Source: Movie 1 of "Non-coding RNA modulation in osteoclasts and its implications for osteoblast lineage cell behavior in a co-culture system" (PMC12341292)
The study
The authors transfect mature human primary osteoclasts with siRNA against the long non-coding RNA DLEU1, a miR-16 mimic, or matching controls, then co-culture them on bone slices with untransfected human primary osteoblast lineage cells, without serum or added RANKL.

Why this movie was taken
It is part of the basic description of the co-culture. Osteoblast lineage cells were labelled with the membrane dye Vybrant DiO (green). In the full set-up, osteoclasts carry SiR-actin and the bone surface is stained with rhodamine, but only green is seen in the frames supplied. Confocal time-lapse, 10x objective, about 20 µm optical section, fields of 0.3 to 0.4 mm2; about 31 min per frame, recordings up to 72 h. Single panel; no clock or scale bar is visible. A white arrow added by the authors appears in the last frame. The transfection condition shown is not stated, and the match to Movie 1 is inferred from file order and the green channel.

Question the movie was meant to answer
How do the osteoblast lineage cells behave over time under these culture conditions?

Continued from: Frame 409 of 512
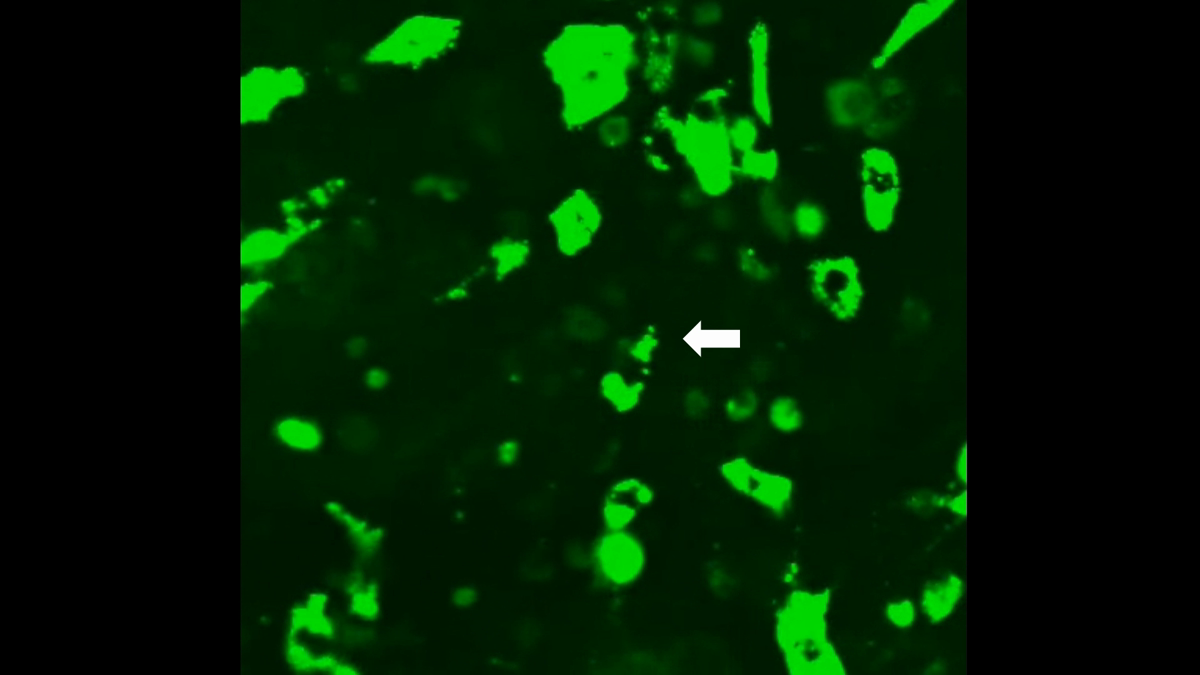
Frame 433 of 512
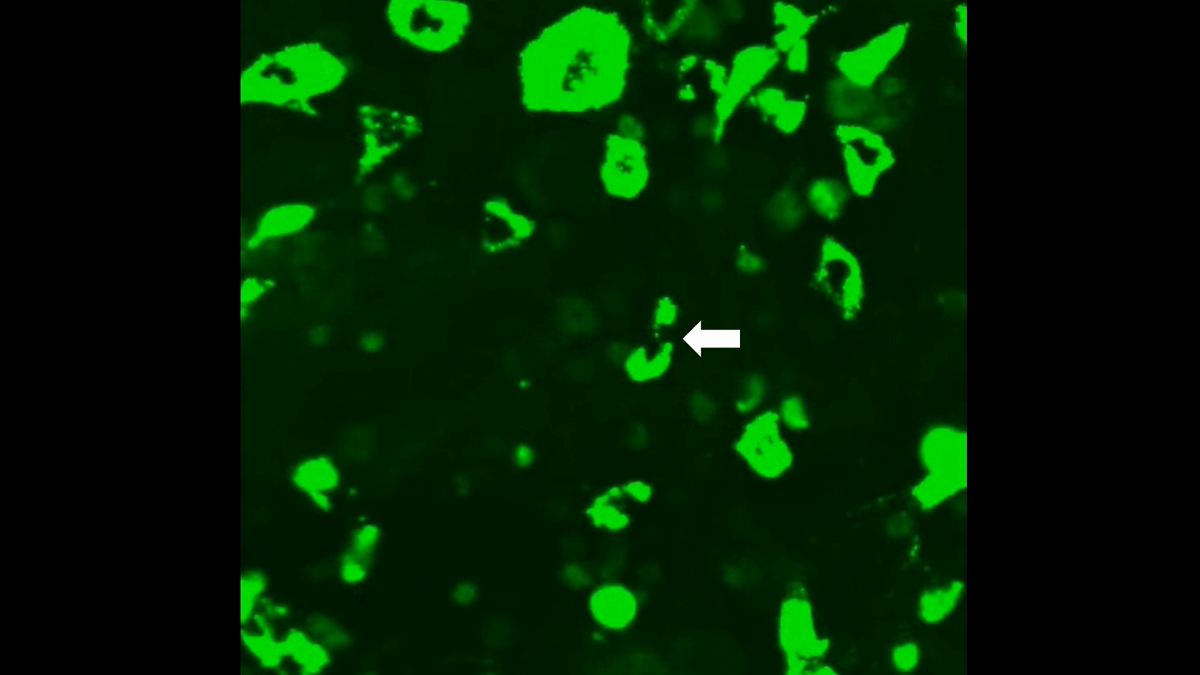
The osteoblast lineage cells are flattening and moving, and the large strap and its former partner repeat their cycle of touch and recoil. The partner, last seen as a bar, sends a thin process back to the strap's tip late in the interval. The link then vanishes and the partner contracts into a compact polygon, touching two faint round neighbours. Tension breaking a weak adhesion is enough to explain this, though contact inhibition remains possible.

Near the arrow, the U-shaped body and its satellite keep travelling together, with the U opening toward the satellite and beads between them. This strengthens the case for one cell with a poorly labelled middle.

Cells at the upper margin broaden around dark, probably nuclear centres, so they still spread late and without serum. Elsewhere, a trailing cell loses its tail and becomes an open ring, while a granular sheet frees itself from its elongated neighbour.

The lower sphere moves away without dividing or re-spreading, supporting weak adhesion, and its former partner opens.

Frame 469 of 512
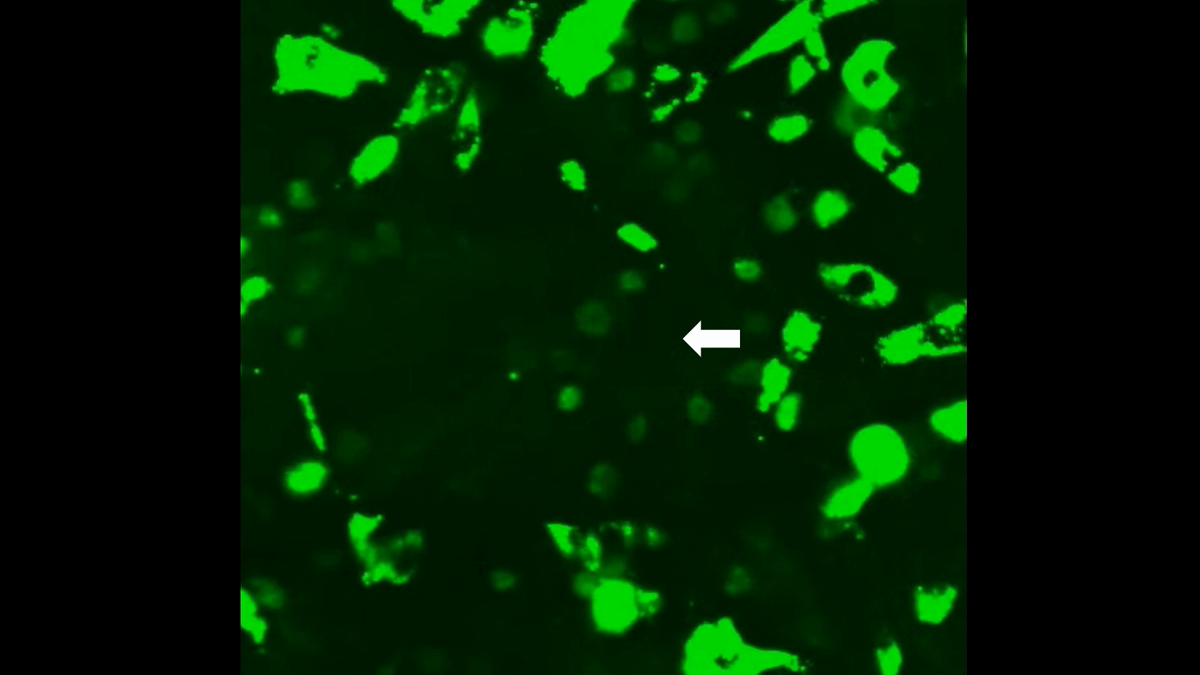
The osteoblast lineage cells are leaving the middle of the field, because most now crawl outward faster than they form lasting contacts. The U-shaped body and its satellite lead this near the arrow: they draw close, the U closes into a bean, then both move off along the same line. Their widening gap weakens my single-cell reading; a leader and follower, perhaps on a shared groove, fits as well.

The large strap's former partner stretches beside its round neighbour over most of the interval, then pinches and parts quickly into a compact body and a short strap. Tension on a thin bridge is likelier than division, since no rounding precedes it, and similar lobes have rejoined.

The ring cell above turns its axis sideways while keeping its round dark centre, probably a nucleus. The lower sphere regains contact with its former partner and becomes angular, so its loss of adhesion may be reversible. Elsewhere, a rounded cell extends a beaded process that detaches late.

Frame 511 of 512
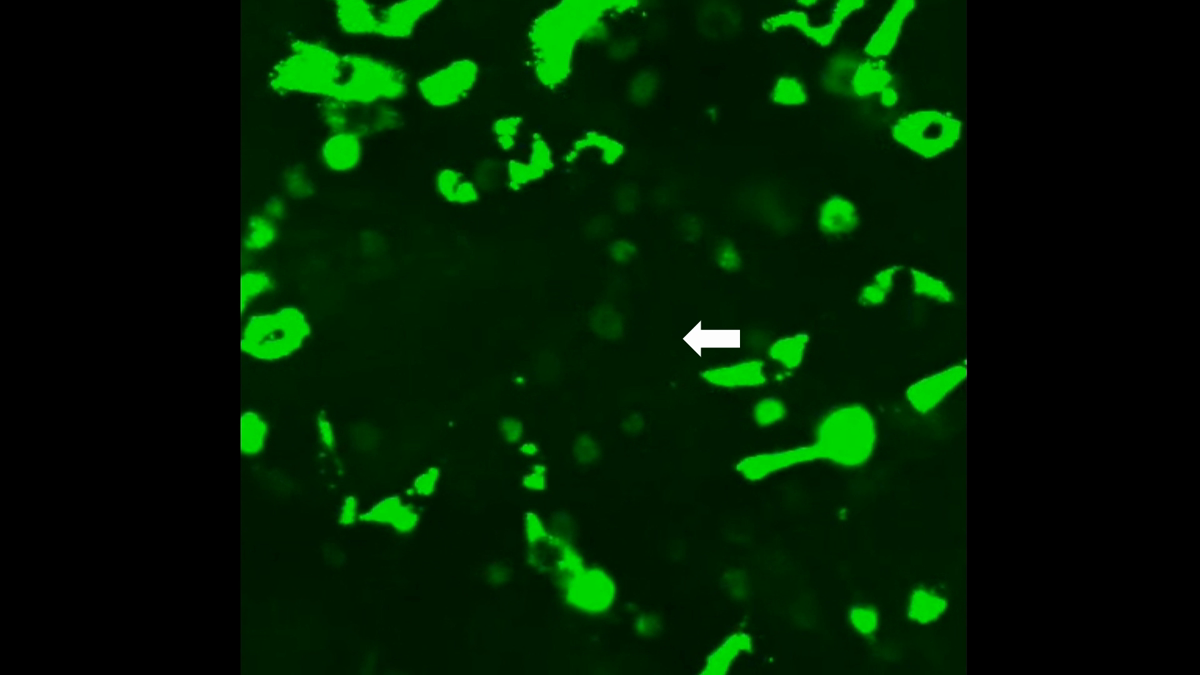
The osteoblast lineage cells remain motile to the end, still remodelling their shape and contacts rather than settling into a layer. The leader and follower, now moving away from the arrow, close their gap and form a ring around a dark centre. This revives the single-cell reading the last note weakened, with an unlabelled nucleus or thin middle between dye-rich ends, although ring and gap soon become irregular again.

Beside the arrow, the two recently parted pieces stay linked by beads, then join quickly before one stretches out sideways; one cell dividing its dye between two lobes is again plausible. The ring cell above opens on one side, making its dark centre less certain as a nucleus.

The large round cell keeps its size while its attached lobe slowly lengthens into an arm, either a protrusion or a tethered neighbour crawling. No division is convincingly shown, so survival and migration, not proliferation, are what DiO supports here; osteoclast influence remains untested in this channel.

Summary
Osteoblast lineage cells settle on bone through adhesions, then probably crawl by actin-driven protrusion at the front and contraction at the rear. The movie holds about 85 distinct images, so at 31 min each it covers about 43 h. In the first 5 h (frames 1–57), compact cells flattened and became star-shaped or sheet-like. The authors' three-channel recording of this same field covers frames 1 to about 371. It shows the upper star's edge following an osteoclast's actin ring, and a large actin-rich cell, probably an osteoclast, pressing on the broad sheet before it split. By about 11 h (frame 129), the sheet had separated into individual cells. The ring collapsed at about 7–8 h; from about 15 to 24 h (frames 177–281), the star became a directional crawler and moved onto its former area, leaving a beaded tail, while other cells reversed, touched and parted. One cell pinched into lobes near frame 257 and had re-spread by about 26 h (frame 305). From about 28 h (frame 335), ring-shaped cells opened and closed, and partners repeatedly touched and recoiled. From about 37 h, labelled cells largely left the middle of the field. To the end, most were still moving and no stable layer had formed.

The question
Without serum or added RANKL, these cells attach, spread, migrate, change polarity and make short-lived contacts. The movie answers the question partly. Spreading is clear in frames 1–57, separation in 81–129, directed crawling in 195–233, recovery from extreme stretching in 257–305, and contact followed by withdrawal in 389–433. Many cells remained motile to frame 511, so prolonged survival is supported, though no viability marker is shown. Proliferation was not convincingly seen. The three-channel recording adds that some of these cells skirt a ring-forming osteoclast and enter its ground after it leaves. One field cannot tell attraction from newly free space, and rhodamine fades almost everywhere, so resorption there is not established. Differentiation, matrix formation and the effect of transfection cannot be judged, because the condition is unknown and there is no comparison. The arrow, present from frame 244, stays fixed as cells pass, so its intended target is unclear.

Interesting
First, separate labelled bodies rise from about 12 in frame 1 to about 40 by frame 244, then level off, with no convincing divisions. Cluster separation, immigration, fragments of dye or cells moving into the optical section are likelier than proliferation. I am fairly sure of the increase, but not of its cause. Nuclear labelling, EdU and z-stacks would test it.

Second, many early cells carry spikes and granular fringes, whereas later ones are mostly smoother, often straps or rings; fine detail falls from about 4–5% of the labelled area to 2–3%. Adhesion may be weakening as serum-derived matrix proteins run out, or DiO may be leaving thin membrane for vesicles. My confidence is moderate for the trend and low for the cause. Paxillin and membrane reporters, with and without fibronectin, would separate these.

Third, crawling cells leave beaded trails (clearest in frames 233–305), and faint rounded bodies lie among them. In frame 1 these faint bodies carry more actin signal than the strongly labelled cells, so some may be osteoclast lineage cells that took up membrane, then or before imaging. The trails are fairly certain; transfer is speculative, because the labelled cells also gain actin signal over time. Genetically encoded membrane tags in the osteoblast lineage cells, with an osteoclast-specific reporter, would test it.

